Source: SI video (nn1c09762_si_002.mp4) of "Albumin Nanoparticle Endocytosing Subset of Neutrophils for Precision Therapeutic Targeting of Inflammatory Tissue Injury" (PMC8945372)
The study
The authors inject mice with albumin nanoparticles about 120 nm wide, either empty (ANP) or loaded with piceatannol, a Syk inhibitor (PANP). They study how neutrophils take them up and test the loaded particles in models of inflammation, including endotoxin (LPS) challenge.

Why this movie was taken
To watch neutrophils in the lung microvasculature of living mice by video-rate two-photon microscopy. Labels in the frame: Ly6G (antibody marking neutrophils, appears green), Nanoparticle (red) and Dex (70 kDa dextran marking the microvessels, blue). Three fields are side by side without treatment labels; probably saline control, LPS plus ANP, and LPS plus PANP from left to right, but this order is not confirmed. For the LPS groups the paper gives LPS 30 mg/kg i.p. 6 h before imaging and particles 3 and 4 h before imaging. The printed clock runs from 00:00 to 01:59, apparently min:s. The scale bar length is not stated.

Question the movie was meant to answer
Do the number and movement of neutrophils in lung microvessels differ between the treatments, and if so, how?

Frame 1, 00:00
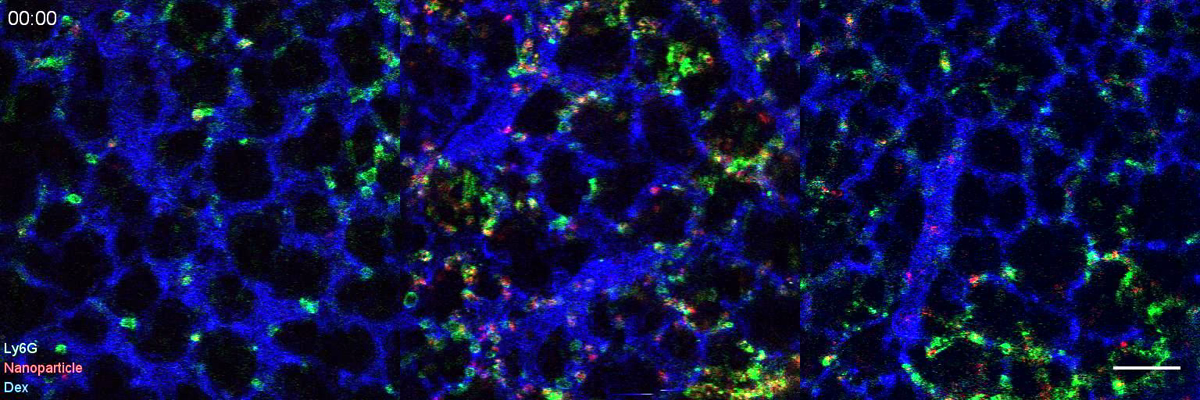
The system is the capillary bed of the living lung, where blood, traced by dextran, fills a mesh of septal capillaries around dark alveolar air spaces and runs into wider vessels. Lung capillaries are often narrower than a neutrophil, so even in health these cells must deform to pass, and some linger as a marginated pool. In other work, LPS stiffens neutrophils and activates their β2 integrins, which traps them. Syk signals downstream of integrins and Fc receptors, so a Syk inhibitor carried in by albumin particles might loosen that hold.

At this moment the left field holds mostly scattered single neutrophils, as expected of a resting pool. The middle field is far more crowded: Ly6G outlines rounded cells packed in the septa, and many also carry nanoparticle signal, which suggests binding or uptake, though overlap alone cannot prove internalisation. Particle signal without Ly6G may lie in other cells. The right field looks intermediate and uneven, with clusters concentrated in one region. Diffuse Ly6G patches over some air spaces could be neutrophils in the alveolar wall or cells that have left the vessels; one optical plane cannot decide. The pattern fits the probable treatment order, but a single frame cannot separate arrested cells from passing ones.

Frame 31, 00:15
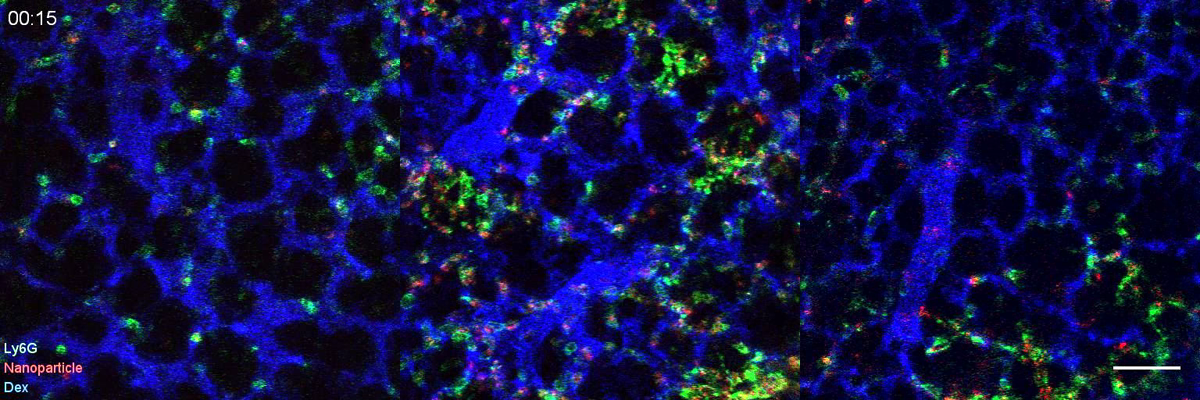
In the crowded middle field, the neutrophils are held rather than passing through. Over 15 s the same rounded Ly6G cells keep their places along the septa, an elongated cell stays against one alveolar wall, and the large clusters keep their outlines. Freely flowing cells would cross such short segments in about a second or less, so this is retention, probably from stiffening, integrin adhesion or both. Particle signal stays with many of these cells, as expected if it is bound or internalised. Dextran still fills the neighbouring wide vessel, but a filled lumen does not prove flow.

The left field is mixed: several scattered neutrophils stay put while others appear, fade or change place between frames, which fits a marginated pool exchanging with blood.

In the right field, the main cluster persists, but at the upper end of the wide vessel one neutrophil moves. It sits nearly still, then near 00:10 steps about one cell diameter into the vessel and holds again, while nearby vessel walls keep their places. A bound cell slipping or crawling along the endothelium would do this. Particle signal across the field rises and falls together with the signal in empty air spaces, so that flicker is in detection and says nothing about release.

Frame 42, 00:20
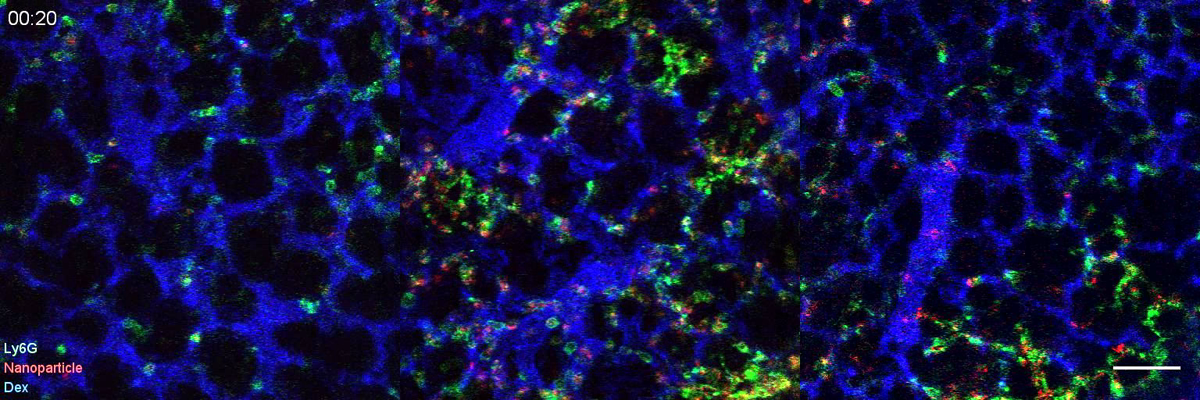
In the crowded middle field, neutrophil retention continues unchanged: the septal clusters keep their outlines, and the elongated cell holds its place against the same alveolar wall, with particle signal staying beside the same Ly6G cells. Twenty seconds is far longer than an unobstructed capillary passage, which favours stable trapping, though adhesion and stiffening would look alike here.

The left field offers a contrast. In one septum a neutrophil appears to shift by about a cell length within a few seconds, then looks stretched along the capillary while nearby alveoli stay put. It is probably deforming to squeeze through, as marginated cells do, although replacement by a second cell is possible. At a septal junction elsewhere, a rounded neutrophil lodges by 00:18, sits for about 2 s and is gone by 00:20, so some pauses in this field are very brief.

In the right field, the main clusters persist and look brighter, but Ly6G background in the air spaces brightens too, so this is not recruitment. A few particle spots linger along the wide vessel, so that material is probably held at its wall or in adherent cells. Nothing here yet shows retained neutrophils being released.

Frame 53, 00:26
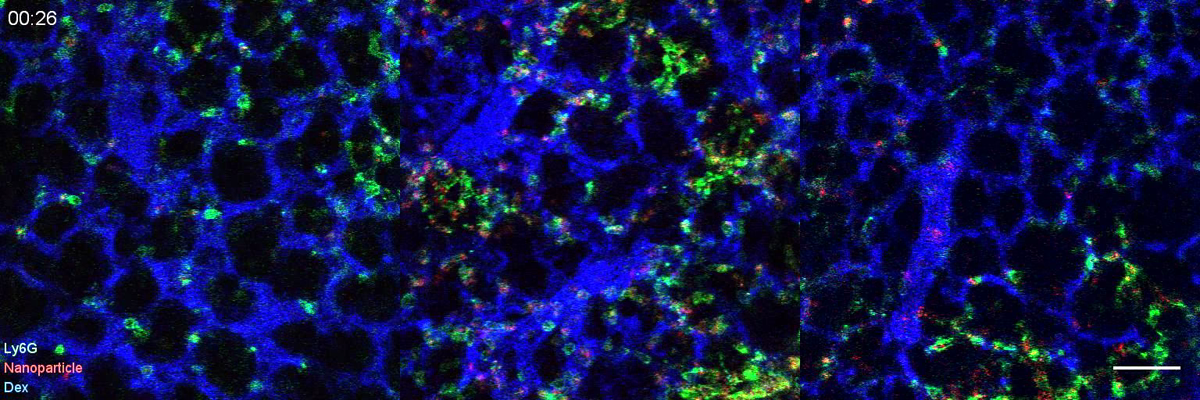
Neutrophils in the crowded middle field remain arrested, and where they sit hints at how. Two rounded cells, outlined by Ly6G at their surface, hold their places for these 6 s in the dextran-filled region along the wide vessel, where narrowness alone should not stop them. This tilts the reading toward adhesion, probably through integrins, unless they lie in small capillaries over or under that vessel. The septal clusters and the elongated cell also stay put, still paired with the same particle spots.

In the left field, Ly6G cells become more numerous near one edge over the last few seconds, but the nearby alveolar outlines change too, so a different depth of septum coming into view is as likely as arrival of cells.

In the right field, Ly6G and particle signals in the main cluster dim, return and dim again, while its layout persists. The background in empty air spaces follows the same rhythm, so detection varies from frame to frame, and the weaker signal now is not evidence that the cluster is releasing neutrophils. On the wide vessel, the neutrophil that stepped in near 00:10 stays beside the upper particle deposit.

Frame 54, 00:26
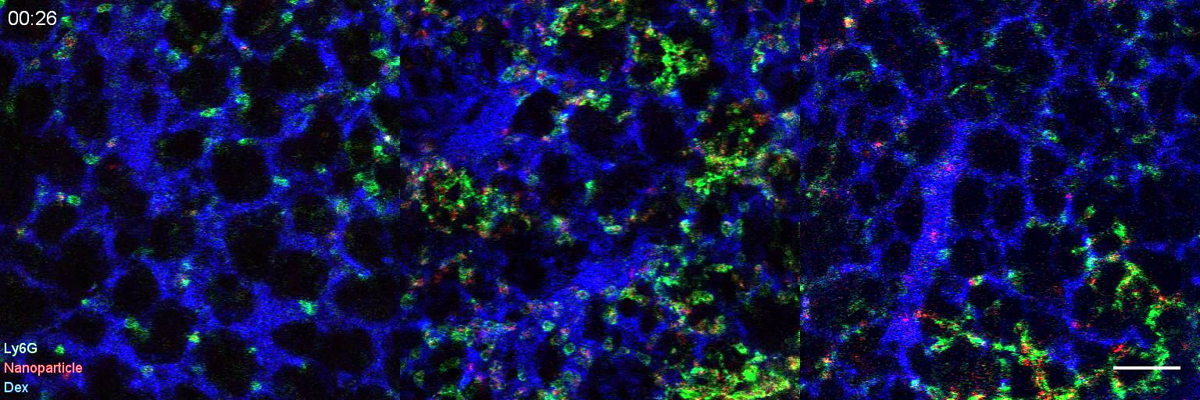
A neutrophil leaves its perch in the right field. Its Ly6G outline, held beside the upper particle deposit of the wide vessel for the previous 15 s, is no longer visible there by the second frame, although the deposit and a second neutrophil farther down the vessel remain. Because Ly6G brightens elsewhere in the field at the same moment, dim detection cannot explain the loss. The cell has probably let go of its site on the endothelium, though a move out of the plane is possible. The main cluster brightens in its familiar layout, with its background, so this is neither recruitment nor release there.

Neutrophils in the crowded middle field stay arrested over this interval of less than a second, too short to add much to the evidence for retention.

In the left field, the Ly6G signal that had built up near one edge thins out again, which favours a change in the depth of septum being imaged over recruitment. One bright neutrophil beside a large alveolus is also gone, although that alveolus keeps nearly the same outline; it may have moved on through the capillary, as a marginated cell can, but a slight shift in depth could hide it too.

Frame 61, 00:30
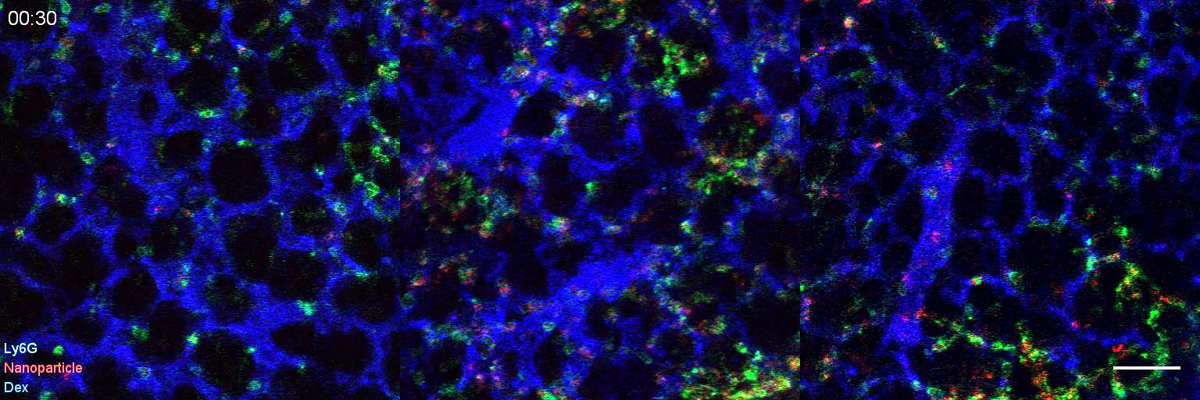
A neutrophil is now moving along the wide vessel of the right field. By 00:27 a bright Ly6G ring sits on the vessel wall about two cell diameters below the site abandoned at 00:26, where only a faint outline lay before, and it creeps on by a little less than a cell diameter by 00:30. It is probably the cell that let go, caught again by new adhesive bonds after a hop of less than a second, though a different cell from the blood could have stopped there. It carries some particle signal. A second neutrophil farther down the vessel stays, so tissue motion is not the cause. The particle deposits weaken and return at nearly the same places together with the background in air spaces, so their flicker is in detection rather than delivery.

Neutrophils in the middle field remain held in the septa for another 4 s. The Ly6G cells between the two neighbouring alveoli keep their places, and the elongated cell stays on its wall, although its lower part fades while Ly6G weakens across the large clusters too.

In the left field, Ly6G cells near the edge thin out and reappear more than once, again favouring tissue motion over recruitment.

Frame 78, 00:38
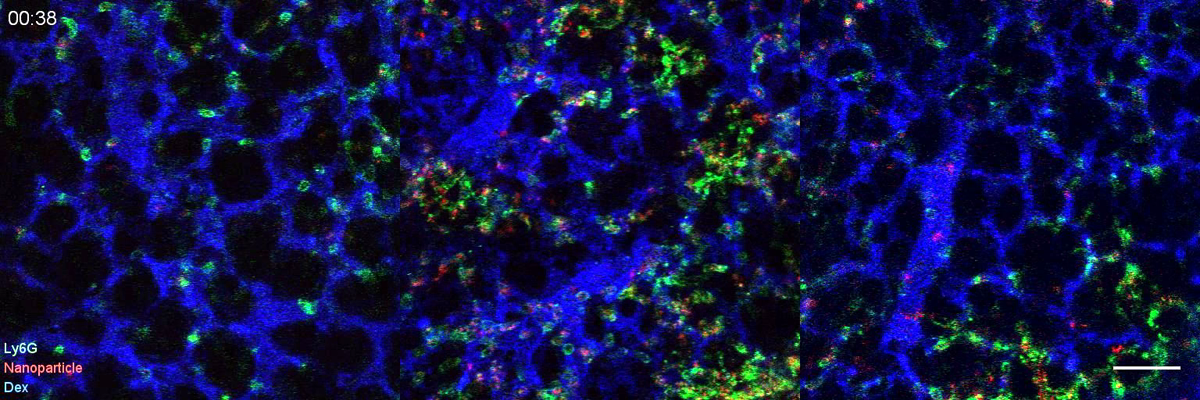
The neutrophil on the wide vessel of the right field creeps further along the wall while its neighbours stay put. Its Ly6G ring advances only slightly for about 4 s, then moves on by more than a cell diameter by 00:37, closing on the middle particle deposit, which hardly shifts. A fainter Ly6G ring is left behind it, so two neutrophils had been lying together, and the second now trails by about a cell diameter. A third neutrophil farther along the vessel stays, so tissue motion cannot explain the advance. Free blood flow would carry a cell off in well under a second, so these cells are probably attached to the endothelium and slipping or crawling as bonds break and re-form. Intravascular crawling is known in mouse lung even at rest (PMC8089477), so this alone cannot show that the treatment loosens adhesion.

In the middle field, the septal clusters remain held. Their Ly6G and particle signals brighten together within the same layout, which does not look like new arrivals. The left field still shows scattered single neutrophils, fewer near the edge where counts have already fluctuated. At its septal junction another rounded neutrophil has lodged since about 00:32.

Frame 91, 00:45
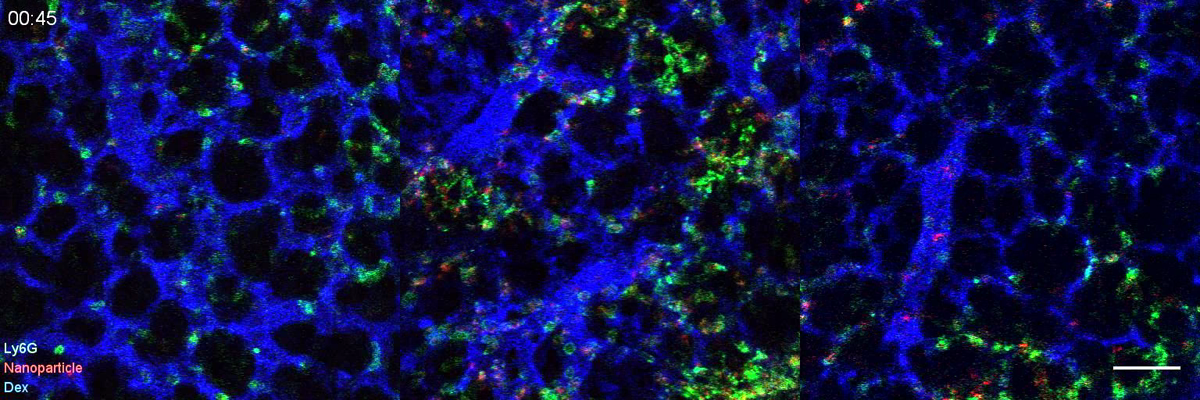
The neutrophil creeping along the wide vessel in the right field does not stop: its Ly6G ring advances by roughly another cell diameter over these 7 s, still short of the middle particle deposit. The second, fainter ring behind it closes the gap until the two touch near 00:44, and then only one ring is seen. The trailing cell may have detached, slipped past or overlapped its partner. The leading ring is weak at 00:45, but it stays on its path, so it has not let go. The particle deposit and the third neutrophil farther along keep their places throughout. Slow, nearly steady travel fits a cell gripping the endothelium while flow or its own motility carries it on.

In the middle field, the septal clusters keep their layout for another 7 s with particle signal still among them, so retention continues. In the left field, the neutrophil lodged at the septal junction since about 00:32 leaves by 00:43 while nearby alveoli hold still, a pause of about 11 s. Scattered neutrophils again become more numerous near the edge where counts have fluctuated before; this still cannot be called recruitment.

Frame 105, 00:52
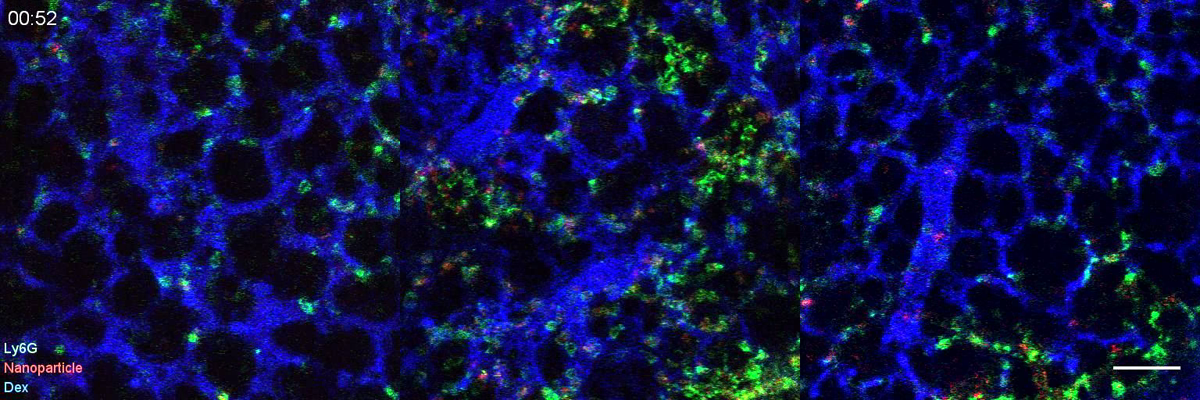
A neutrophil arrives and lodges in the right field. Between 00:46 and 00:47 a bright Ly6G outline appears in a narrow septum beside the wide vessel, where there was no such cell before. Over the next 2 s it changes from elongated to rounded and shifts by roughly a cell width, then holds its place to 00:52. The vessel and its particle spot barely move, so tissue motion does not explain this. Probably a cell carried in by blood slowed, deformed and became stuck in a capillary too narrow for it, with or without adhesion. Neutrophils can therefore still enter and be caught in this field.

On the wide vessel, the creeping neutrophil carries on toward the middle particle deposit, gaining another half cell diameter or so, and its Ly6G ring is clear at 00:51. By 00:46 another Ly6G cell sits on the same wall just beyond it, where none lay before. It may be the trailing neutrophil lost at 00:44, which slipped past and caught hold again, or a new arrival from blood.

In the middle field, the clusters remain held; in the left field, scattered cells still fluctuate.

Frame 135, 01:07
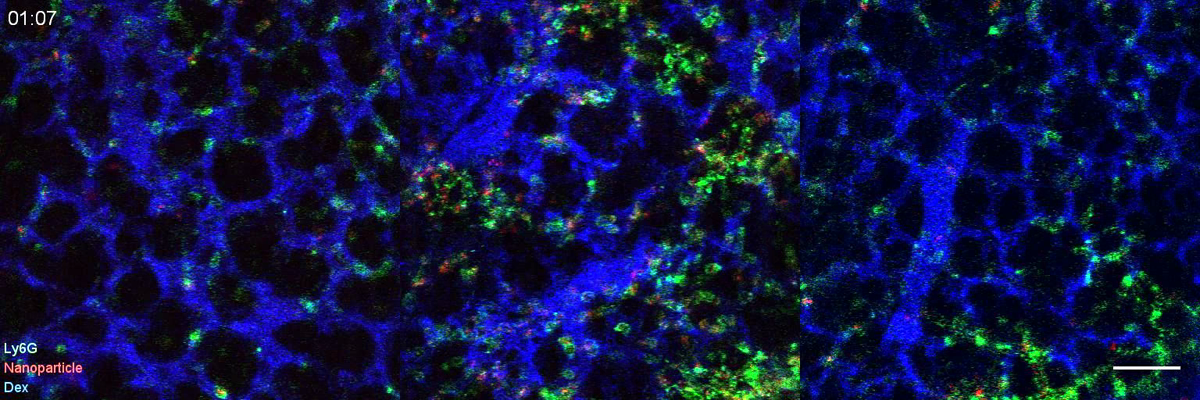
The left field now shows marginated neutrophils stopping and moving on within seconds. By 00:54 a strongly Ly6G-positive, rounded neutrophil lodges at the septal junction that has already caught others, and holds there for about 7 s. A second neutrophil runs into it near 00:58. By 01:02 a bright cell stretches and slides along the septum, reaching about two cell lengths away by 01:04, against a neutrophil already resident there. By 01:07 only the resident remains. Alveoli and several nearby neutrophils keep their places, so tissue motion is unlikely. The cell was probably caught until it deformed enough for blood pressure to push it through, though its final loss could be a move out of the plane. Repeated capture at one junction suggests a local narrowing.

In the middle field, the septal clusters keep their layout for the whole 15 s, with particle signal still among them.

In the right field, the neutrophil creeping along the wide vessel comes to rest on the wall near the middle particle deposit at about 01:00. It has travelled about four cell diameters in 33 s, far slower than blood. A weaker particle deposit farther down the vessel fades out near 00:58 and does not return by 01:07, so it probably detached or left the plane. The wider particle flicker follows the air-space background. The main cluster persists.

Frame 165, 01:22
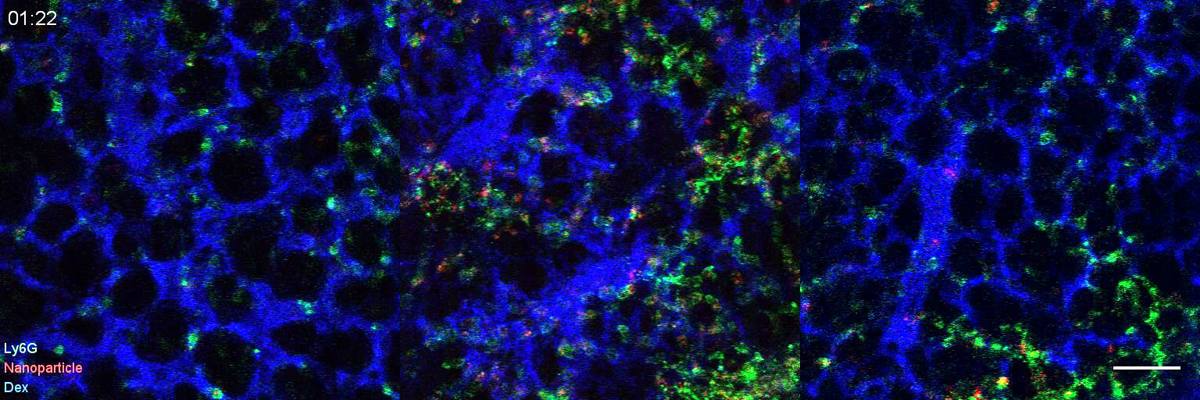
Several neutrophils now rest around the middle particle deposit on the wide vessel of the right field. The one that crept there stays on the wall just before the deposit. Another Ly6G ring, just beyond the deposit and clear at 01:14 and 01:22, shifts by somewhat less than a cell diameter in 15 s. Both are probably still bound to the endothelium, one at rest and one sliding or crawling very slowly. Particle deposits persist at the upper, middle and lower parts of the vessel. The middle one sits between the rings rather than inside either, so its particles are more likely held by endothelium or another adherent cell than taken up by those neutrophils. Not all particle signal here therefore reports neutrophil uptake.

The left field keeps exchanging cells with the blood, but one neutrophil holds a septum throughout, at the site where the sliding cell ended, and brightens by 01:14. Others show only briefly, consistent with unequal pauses in narrow capillaries, although small depth changes could add to this.

In the middle field, the septal clusters hold their layout for another 15 s, still mingled with particle signal, so retention there now spans the whole recording to this point.

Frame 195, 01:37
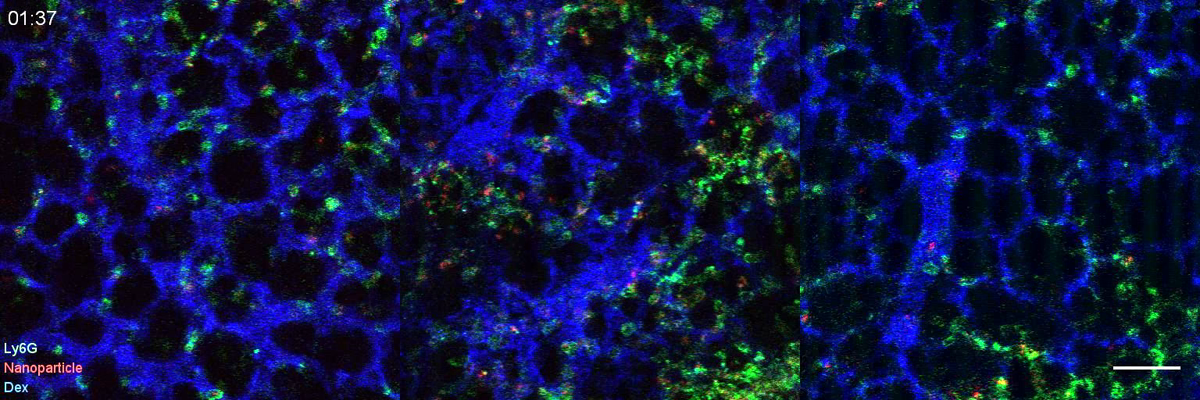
In the left field, neutrophils keep exchanging between blood and septal capillaries, with some pausing while others move on. A stretched Ly6G cell above one alveolus stays put until about 01:24, then by 01:29 a rounder outline sits about a cell length farther along, where it remains with only small shifts. A neighbouring neutrophil and the alveoli hold still, so the cell probably squeezed forward and lodged again, although a second cell could have stopped beside it. By 01:34 another outline appears at or close to the septal junction that caught earlier cells and is still there at 01:37, probably a new arrival. The bright resident neutrophil stays in place throughout, so even resting pauses can be long. A few weak particle-channel spots also recur here. If this is the saline control, they are background, so isolated spots elsewhere need caution.

In the middle field, the clusters stay held.

In the right field, neutrophils away from the wide vessel creep as well: one advances about a cell diameter along the septum around an alveolus over these 15 s while the alveolus holds its shape. That fits crawling inside the capillary. The main cluster fades as alveolar outlines change, so neutrophil release cannot be inferred.

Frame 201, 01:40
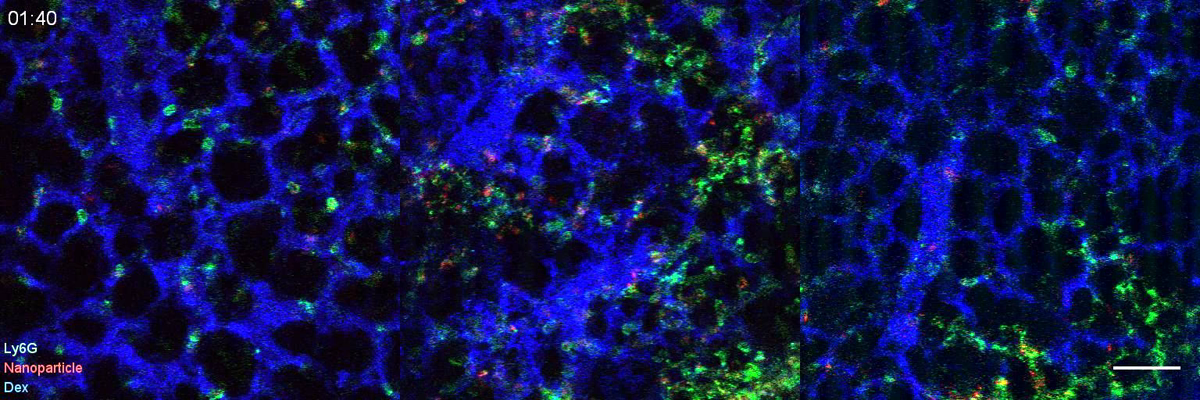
The neutrophils and particle deposits along the wide vessel in the right field stay attached over these 3 s. The Ly6G ring next to the middle particle deposit weakens and sharpens but keeps its place, so this cell is still probably held on the endothelium. Another neutrophil, where a branch meets the upper end of the vessel, fades and returns twice at the same site. The upper and middle particle deposits weaken and strengthen too, in step with the background in empty air spaces, which points to changing detection rather than to cells detaching and being replaced. The brief brightening of Ly6G and particle signal across the field at 01:39, air spaces included, is likewise gone in the next frame, so it is not recruitment.

In the middle field, the septal clusters stay held with particle signal among them. In the left field, the bright resident neutrophil stays, and the cell that lodged near the septal junction by 01:34 is still there, a pause of about 6 s so far. No clear passage is seen.

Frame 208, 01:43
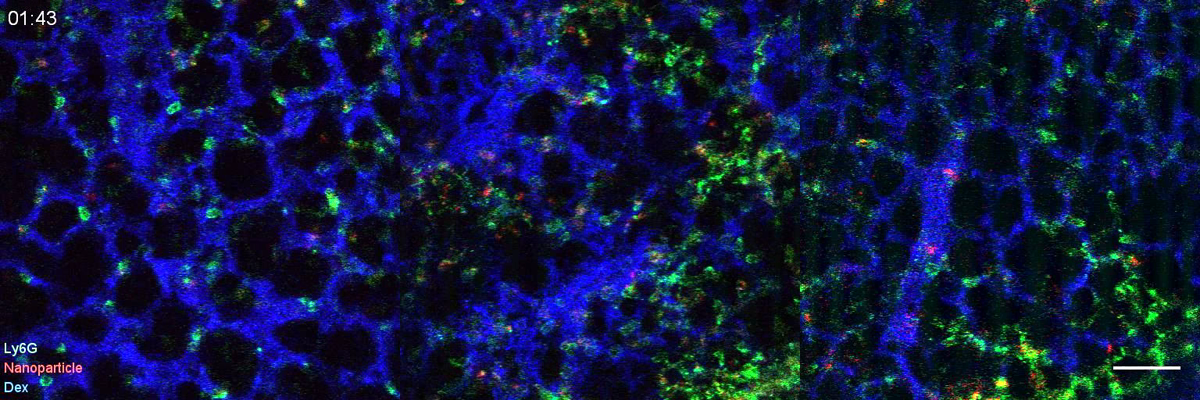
In the left field, one neutrophil moves up against another. The cell that lodged near the septal junction by 01:34 stretches along the septum by 01:42 and advances until, at 01:43, it lies against the bright resident neutrophil, while the adjacent alveolus barely changes. The resident therefore looks drawn out because a second cell has joined it, rather than because it is starting to leave. The pause before this move was about 8 s. The moving cell probably deformed enough to slip past a narrow point and was then stopped by the occupied segment ahead.

In the middle field, neutrophils stay trapped around the air spaces. The clustered Ly6G cells and a mixed Ly6G and particle patch in the septum below one alveolus keep their places, even as the dextran-filled vessel and nearby alveolar outlines change slightly with depth. Particle signal stays with these cells, so the material is probably bound to them or taken up, although it could also sit in a neighbouring cell.

In the right field, particle deposits along the wide vessel fade and return at the same sites more than once in 3 s, together with the air-space background. Their strong signal now is therefore not new delivery.

